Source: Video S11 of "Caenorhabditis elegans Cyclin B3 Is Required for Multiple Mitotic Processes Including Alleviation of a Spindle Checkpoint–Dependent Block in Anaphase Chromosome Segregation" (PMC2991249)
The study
The authors use feeding RNAi to deplete the B-type cyclin CYB-3 in C. elegans, alone or together with other proteins, and film meiosis and the first mitotic division of early embryos to test what CYB-3 does in the cell cycle.

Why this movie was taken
It is one of a set of double depletions in which CYB-3 is removed together with a spindle assembly checkpoint protein, here SAN-1 (the worm Mad3). The mother was of strain OD57, fed a mixture of cyb-3 and san-1 dsRNA bacteria. Red is mCherry::histone H2B (chromosomes); green is GFP::alpha-tubulin (microtubules). Single merged panel, spinning disk confocal, 60x lens; the subject is a one-cell embryo. The methods give 30 s between images and 1 µm z-sections for live imaging; no clock or scale bar is printed, and how the z-sections were combined is not stated. Playback is 2.5 frames per second.

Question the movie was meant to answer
When CYB-3 and SAN-1 are depleted together, how do the chromosomes and spindle behave during the first mitosis?

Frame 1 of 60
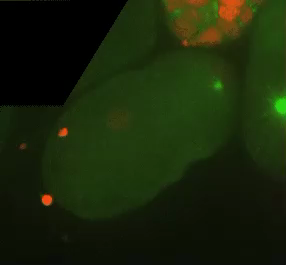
The subject is a newly fertilised *C. elegans* zygote preparing for its first mitosis. Normally the sperm brings in paternal chromatin and the centrioles that build both spindle poles. The two pronuclei meet, the centrosomes separate, and after nuclear envelope breakdown microtubules attach to kinetochores along the holocentric chromosomes. CDK-cyclin B complexes drive mitotic entry, while the checkpoint, which includes SAN-1, delays anaphase until attachments are made. Removing both CYB-3 and SAN-1 asks whether any defect in chromosome movement or anaphase timing depends on that checkpoint brake. If it does, losing SAN-1 should relieve it; if not, it should persist.

Meiosis appears to be over: compact H2B bodies, probably polar bodies, lie at and just outside one end, marking the likely anterior. Inside the cell, the faint, diffuse H2B sphere is probably the oocyte pronucleus, its chromatin still decondensed and already some distance from the cortex. At the opposite end, a small tubulin focus marks the sperm centrosomes, not resolved as two, beside a very faint H2B haze that is probably the paternal pronucleus. The pronuclei have not met and no spindle exists, so the zygote is in interphase or early prophase. The far larger aster in the neighbouring embryo resembles a mitotic centrosome, showing how immature this one is.

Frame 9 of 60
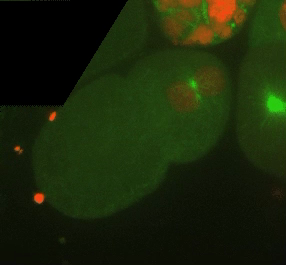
The oocyte pronucleus has crossed the zygote and met the sperm pronucleus near the posterior end, which confirms the polarity inferred earlier. It moves slowly at first, then roughly twice as fast as it nears the sperm asters, and stops once the two abut. In normal embryos, dynein on the nuclear envelope pulls the pronucleus along astral microtubules toward the centrosomes; the acceleration fits such capture, so that machinery evidently works here despite the depletions.

The centrosomes are beginning to separate: the single tubulin focus resolves into two, which end up at the junction between the pronuclei, one weaker, perhaps partly out of focus. They stay less than half a pronuclear width apart, whereas in the control movie (Video S5) they already flank the pronuclei at meeting; slow separation or the viewing angle could explain this. The pronuclei enlarge and their H2B signal strengthens, probably through nuclear import, though focus could contribute. Their chromatin stays largely diffuse, with no discrete chromosomes, so this is still interphase or early prophase.

The flank furrow, only a shallow notch at the start, deepens and now indents both sides. It is probably pseudocleavage, a transient actomyosin contraction that accompanies cortical polarisation, not cytokinesis, since no spindle exists.

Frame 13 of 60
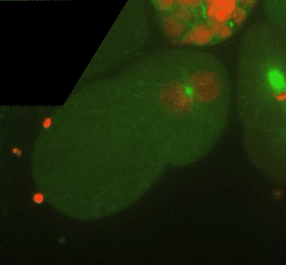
The zygote is moving into prophase. Chromatin in the oocyte pronucleus, largely diffuse when the two pronuclei met, turns grainy within about 2 min of contact and holds brighter H2B clumps from then on. The sperm pronucleus follows more faintly, though focus may exaggerate the lag. This is probably the start of chromosome condensation, driven by condensin and rising CDK activity, so some condensation begins despite CYB-3 depletion. In the control movie (Video S5) the oocyte pronucleus already holds bright clumps before contact, so condensation here is late relative to migration. A cyb-3 + mdf-1 embryo (Video S10) also holds clumps at contact, so the depletions need not be the cause.

The pseudocleavage furrow relaxes: one flank smooths out and the other notch becomes shallower. This supports the earlier reading, since cytokinesis would have kept ingressing.

The pronuclei and the centrosome between them shift slightly anteriorly, probably the start of centration, in which dynein pulls on astral microtubules. Fine tubulin fibres now reach from the focus into the cytoplasm. The second centrosome is no longer distinct, most likely because it lies out of focus. Both pronuclei remain round and separate, with no spindle.

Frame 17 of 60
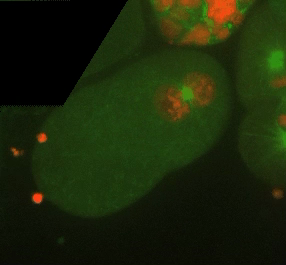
The zygote is advancing through prophase. Chromatin in the oocyte pronucleus is now gathered into thick, bright H2B clumps, and the sperm pronucleus, which trailed it, has coarsened as well. Condensation is therefore progressing without CYB-3, probably because other cyclin-CDK complexes still support it. Discrete chromosomes cannot yet be counted. Both pronuclei stay round, with diffuse H2B around the clumps and no tubulin invading them, so their envelopes are probably still largely intact.

The visible centrosome has grown from a small point into a broader tubulin mass. This is probably maturation, in which pericentriolar material expands and nucleates more microtubules, though a focus change may contribute. The second centrosome remains unresolved.

The pronuclei and centrosome creep slightly further toward the anterior, but the complex is still well posterior, so centration is incomplete. The remaining pseudocleavage notch has nearly flattened as cortical contraction relaxes. No spindle has formed, so the SAN-1 question is still untested here.

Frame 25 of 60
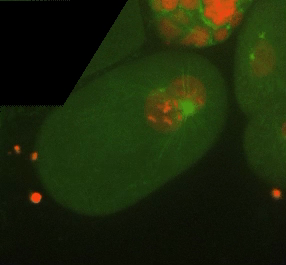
The zygote has reached late prophase, with condensation resolving individual chromosome-like bodies. In the oocyte pronucleus, the H2B clumps thicken and separate into short bright bars. The sperm pronucleus is patchier, with clumps near its rim and the centrosome. CYB-3 depletion has therefore not blocked extensive condensation. Diffuse H2B still fills both round pronuclei, so envelope breakdown has probably not occurred. The fibres crossing the sperm pronucleus could be running over its surface.

The visible centrosome barely shifts within the pronuclear complex at first, then moves to one side of the junction late in the interval. Tubulin now appears at the opposite side, probably the second centrosome or its microtubules, which would put the pair transverse to the long axis. Longer astral fibres spread into the cytoplasm, where dynein would pull. The complex has crept anteriorly but remains posterior, so centration and rotation are incomplete.

The neighbouring embryo's mitotic aster breaks up and two small foci appear beside a decondensed nucleus, consistent with mitotic exit.

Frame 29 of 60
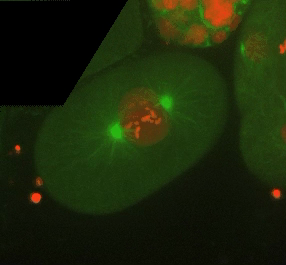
The zygote has centred and rotated its pronuclear complex, setting up division along the anterior-posterior axis. The second centrosome, only suspected before, is now clearly resolved. The centrosome pair turns steadily from a steeply oblique position to nearly parallel with the long axis in about 90 s, then holds that angle while the complex keeps moving anteriorly, ending close to mid-cell. In normal embryos, dynein pulling on long astral microtubules drives both movements, so that force system evidently works despite the CYB-3 and SAN-1 depletions.

Both centrosomes brighten and their asters lengthen, consistent with further maturation, though better focus contributes. Condensed chromosomes form sharper, thicker bars, still scattered and not congressed. Diffuse H2B persists in the pronuclei and most of their interior excludes microtubules, so the envelopes are probably largely intact. A few fibres at the edge facing the anterior centrosome could mark early local breakdown, or lie over the surface. Kinetochore attachment and anaphase timing, where SAN-1 would matter, are still ahead.

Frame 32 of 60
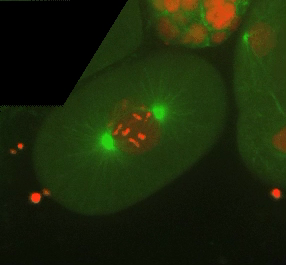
The zygote is finishing prophase. The condensing chromosomes separate and shorten into about six discrete, compact rods in the more clearly focused pronucleus. That would fit one haploid set, though a single view could omit some or include chromosomes from the other pronucleus. Condensation therefore reaches individual chromosomes despite CYB-3 depletion.

The diffuse H2B in the other pronucleus persists at first but is much weaker by the end, and its outline blurs. Its envelope may be becoming permeable, letting unbound histone leak out, though a focus shift could look the same. The clearer pronucleus keeps its haze and mostly excludes microtubules, so full envelope breakdown has not occurred.

The complex moves a little further anteriorly and now sits at about mid-cell, holding its axial alignment. Both centrosomes grow broader and brighter, consistent with continued maturation, while their separation barely changes. The rods remain scattered, some close to the poles, with no spindle or metaphase plate, so attachment and checkpoint timing remain untested.

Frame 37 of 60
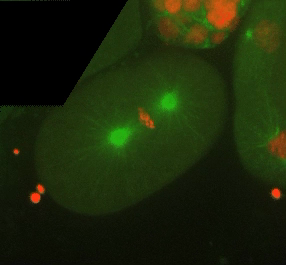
The zygote has entered prometaphase and built a metaphase-like plate. Both envelopes have evidently become permeable: the diffuse H2B in the clearer pronucleus almost vanishes within one 30 s step, presumably as unbound histone escapes, giving microtubules access to the chromosomes. The rods, first scattered, gather between the poles within about a minute, then tighten into a plate across the spindle axis over the next minute. Fainter chromosomes, probably from the other pronucleus, appear to join it.

This alignment implies that kinetochores capture microtubules from both poles without CYB-3, though it cannot show whether every attachment is correct. The poles draw slightly closer, then recover, with no net separation. In embryos lacking kinetochores they spring apart early, so attachments here probably resist cortical pulling. The whole spindle shifts slightly posteriorly, suggesting that asymmetric pulling has begun.

Sisters have not visibly separated. With SAN-1 depleted, anaphase timing now becomes the test: prolonged arrest would argue against a SAN-1-dependent brake.

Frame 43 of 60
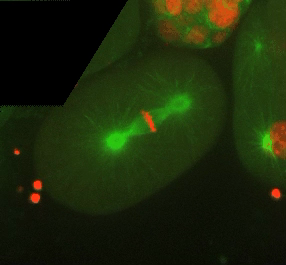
The zygote stays in metaphase with its sister chromatids apparently still together, even though SAN-1 has been targeted. The chromosomes tighten from a loose, lumpy plate into a thin, straight bar, which never splits. If images are 30 s apart, this lasts about 3 min after plate formation. Unperturbed zygotes usually enter anaphase about 3 min after envelope breakdown, so anaphase already looks late. This begins to favour a SAN-1-independent delay, perhaps in activating the APC/C or separase, although incomplete knockdown remains possible.

The spindle lengthens by roughly a fifth over the first 90 s, then holds nearly steady. Cortical dynein probably pulls the poles outward until the plate's bipolar attachments and cohesion resist. Microtubule bundles between poles and plate become denser, consistent with more or stronger kinetochore fibres, and the plate stays roughly midway.

The posterior centrosome broadens into a ring with a dimmer centre, while the anterior one stays compact and brighter, probably reflecting enlarged pericentriolar material and asymmetric pulling. No cytokinetic furrow has appeared.

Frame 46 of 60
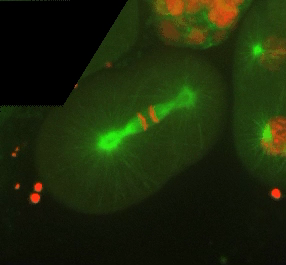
The zygote enters anaphase: the single chromosome plate, intact through frame 45, splits within one 30 s step into two parallel bars that share its H2B signal almost equally (about 52:48), as expected if sisters separate evenly. No chromatin bridges the gap, so separase has probably cleaved cohesin throughout and no gross attachment errors are evident.

The poles creep apart before the split, then jump by about an eighth as it happens. Each chromosome set stays nearly the same distance from its pole, so spindle elongation does most of the separating, as is usual in *C. elegans* zygotes. Cortical dynein probably pulls the poles outward, and the posterior centrosome broadens and flattens across the spindle axis, which fits strong pulling there.

The split comes about 6.5 min after the nuclear H2B haze was lost, against about 3 min in the control movie (Video S5). In the cyb-3-only movie (Video S6) the plate is still single more than 11 min after haze loss. Targeting SAN-1 therefore appears to lift the block to separation, so the checkpoint was probably maintaining it. A delay remains, from residual checkpoint signalling or a SAN-1-independent role of CYB-3. No clear cytokinetic furrow has formed.

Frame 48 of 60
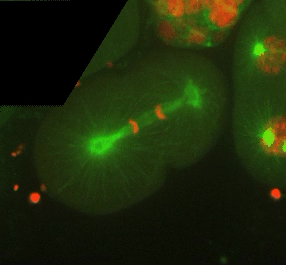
The zygote moves through anaphase and begins cytokinesis. The chromosome sets more than double their gap over two steps while each stays nearly the same distance from its pole. Pole separation grows by almost a fifth, enough to account for the parting, so spindle elongation (anaphase B) still does the work. The sets shorten and thicken slightly, with no visible bridges or laggards, supporting clean sister separation.

The posterior centrosome flattens into a bar across the spindle axis while the anterior one stays rounder, probably because stronger cortical dynein pulling posteriorly stretches the pericentriolar material. Astral fibres lengthen toward the cortex.

Both flanks now indent in line with the spindle midpoint, one much deeper. In normal embryos, the central spindle and asters activate RhoA to assemble an actomyosin ring, and ingression is often lopsided. Because the spindle is posteriorly displaced, the anterior daughter should be larger. CDK activity has presumably fallen, so the embryo is exiting mitosis. Furrowing alone would not show that SAN-1 depletion released anything: in the cyb-3-only movie (Video S6) the flanks also furrow around a plate that never splits. Sister separation is the difference.

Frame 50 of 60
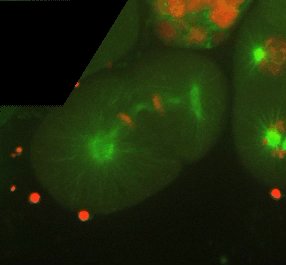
The zygote is in late anaphase, and its spindle now bends instead of pushing its poles further apart. The poles keep nearly the same straight-line separation, but the gap between the chromosome sets grows by about a fifth, mostly in the first step. Each set still stays about as far from its pole, so the extra length goes into an arc bowed away from the deeper furrow. Lopsided furrowing may displace the middle of the spindle. The deeper notch shifts posteriorly without clearly deepening; its inner membranes could be pressed together and unresolved.

Between the sets, the tubulin first thins, then forms a narrow curved bundle, probably antiparallel microtubules compacting into a central spindle. Tubulin around the anterior centrosome spreads into a dimmer, uneven ring, while the posterior one stretches into a longer, thinner bar. Dynein pulling probably pulls apart the pericentriolar material as phosphatases weaken it. The sets show no obvious bridges or laggards, and their H2B has dimmed, though focus could explain that.

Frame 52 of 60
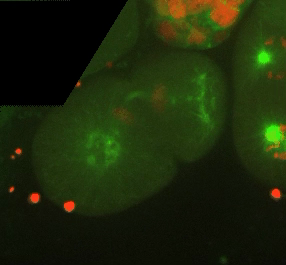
The zygote moves into telophase as its separated chromosomes begin to decondense. Both H2B bars broaden and dim over two steps, as expected when CDK activity falls and phosphatases reverse mitotic phosphorylation. A neighbouring embryo keeps bright, compact asters, so general fading is unlikely, though local focus could contribute. No chromatin bridge is visible, but nuclear envelopes cannot be judged.

The centrosomes disassemble: the anterior tubulin mass opens into a patchy, hollow cluster while the posterior bar frays into a branched network. Astral fibres fade, so weakening pericentriolar material probably nucleates fewer microtubules while dynein still pulls it apart. A similar opening follows anaphase in the control movie (Video S5), so it is ordinary mitotic exit. The poles barely part further, by about 3%, but the chromosome sets part by nearly a fifth, so they are no longer simply carried by the poles.

The deeper furrow advances modestly and the opposite flank indents more distinctly. The narrow midzone bundle shifts toward that shallower furrow, consistent with lopsided ring closure, but cytokinesis is not visibly complete. The double-depleted embryo is therefore progressing through mitotic exit after separating its chromosomes.

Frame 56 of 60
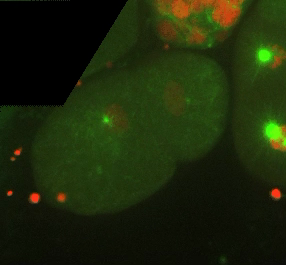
The zygote is leaving mitosis and rebuilding two interphase-like nuclei. Each chromatin mass swells steadily from a condensed bar into a smooth, dim H2B oval, implying that a nuclear envelope has re-formed and that import is expanding it. Each forms a single body with no visible bridge or micronucleus, supporting even segregation. The nuclei move apart by over half, mostly through posterior nuclear movement.

The hollow anterior tubulin cluster and posterior network disperse while a compact focus emerges at the anterior edge of the anterior nucleus and a smaller one beside the posterior nucleus. These are probably centrioles with little remaining pericentriolar material; the control movie (Video S5) shows a similar focus emerging at this stage. The anterior focus approaches its nucleus, probably drawn by dynein; a faint second spot could be its sister or a remnant.

The midzone bundle fades by about a minute in. The shallower furrow smooths, while the deeper notch keeps most of its depth, so it has not regressed. No membrane is visible between the nuclei, but tubulin does not mark membrane and none is visible between control daughters either, so its absence is no sign of failed cytokinesis.

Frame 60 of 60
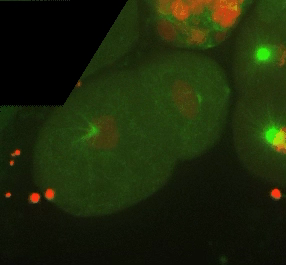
The zygote's products are now in an interphase-like state, and their centrosomes are starting to organise microtubules again. Over about 2 min both nuclei enlarge, keeping smooth, diffuse H2B, which fits continued nuclear import. Each stays a single body with no visible bridge or micronucleus. They move apart by about 40%, each toward its own end of the embryo behind a closely apposed centrosome, so dynein pulling on astral microtubules probably positions them.

The anterior focus flattens against its nucleus and sends long fibres toward the anterior cortex by the end. The posterior focus brightens and stretches along the nuclear surface, possibly as duplicated centrioles begin to separate, though two are not resolved.

The deep notch persists and the opposite flank dips slightly. Background tubulin is about a tenth brighter posterior to the line joining them, with a fairly abrupt border, as if two daughters now hold separate cytoplasm. Cytokinesis has therefore probably completed, though no membrane marker proves it.

The double-depleted embryo clearly separates its sisters and exits mitosis. In the cyb-3-only movie (Video S6) the plate never splits before the chromatin fades, so the block to separation evidently depends on SAN-1, as other work summarises for the worm checkpoint (PMC7660922).

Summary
The zygote uses dynein pulling on astral microtubules to position its pronuclei and spindle, and kinetochores to align chromosomes; loss of cohesion then allows the sisters to part. Times assume 30 s per frame, as the clocks in two companion movies show. With CYB-3 and SAN-1 targeted, the pronuclei have met posteriorly by 4 min (frame 9) and condense their chromosomes over the next 11 min. The complex centres and rotates onto the long axis by about 14 min (frame 29). Nuclear H2B haze is lost and tubulin enters at about 16 min (frame 33), marking envelope breakdown, and chromosomes form a plate by 18 min (frame 37). The plate tightens and holds until it splits cleanly and evenly at about 22.5 min (frame 46). Spindle elongation carries the sets apart, and a lopsided furrow appears by 23.5 min (frame 48). From 25.5 min chromatin decondenses and centrosomal tubulin disperses. By 29.5 min (frame 60) the embryo holds two smooth nuclei, each with a new microtubule focus.

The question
The movie answers the descriptive question clearly for this one embryo. Chromosomes condense and congress onto a bipolar spindle (frames 32-37), wait as a single plate (37-45), then split into two matched sets without visible bridges or laggards (46-50). The poles part and two nuclei form (52-60). Anaphase comes about 6.5 min after envelope breakdown, against about 3 min in the control movie (Video S5) and 131.6 s in published wild type (PMC3411242). In the cyb-3-only movies (Videos S6, S8) the plate never splits cleanly, even though the embryos furrow; in S6 it is still single more than 11 min after haze loss. In the cyb-3 + mdf-1 movie (Video S10) it does split. SAN-1, like MDF-1, is therefore needed to maintain the block to sister separation caused by CYB-3 loss, as other authors also summarise (PMC7660922). These are single embryos, and no movie here shows how completely either protein was reduced or what san-1 RNAi does alone.

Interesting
1. Mitotic entry is slow, and SAN-1 targeting does not correct it. About 12.5 min pass between pronuclear meeting and envelope breakdown, against about 4 min in the control and about 8 min in the cyb-3-only embryo of Video S6. CYB-3 loss could slow S phase or CDK activation, separately from the anaphase block. Confidence is fairly high for the delay, low for its cause. Timing PCNA foci and envelope breakdown in several embryos of each depletion would test this.

2. Anaphase remains late despite SAN-1 targeting. The cyb-3 + mdf-1 embryo is also late, about 11 frames after haze loss against about 6 in the mdf-1 embryo (Video S9). Residual checkpoint signalling or a checkpoint-independent role of CYB-3, such as in APC/C or separase activation, could explain it. I am fairly sure of the delay but not of its cause. Null san-1 or mdf-1 mutants treated with cyb-3 RNAi, with a separase sensor, would separate these.

3. The anaphase spindle bows away from a deep one-sided furrow (frame 50). The cyb-3 + mdf-1 spindle also bows away from its deeper furrow, while the control midzone stays straight, so CYB-3 loss may weaken the midzone or unbalance furrowing. A step in background tubulin between the notches by frame 60 suggests that cytokinesis completes. The bending is clear; its cause is not. A membrane marker, SPD-1 imaging and several embryos would decide.

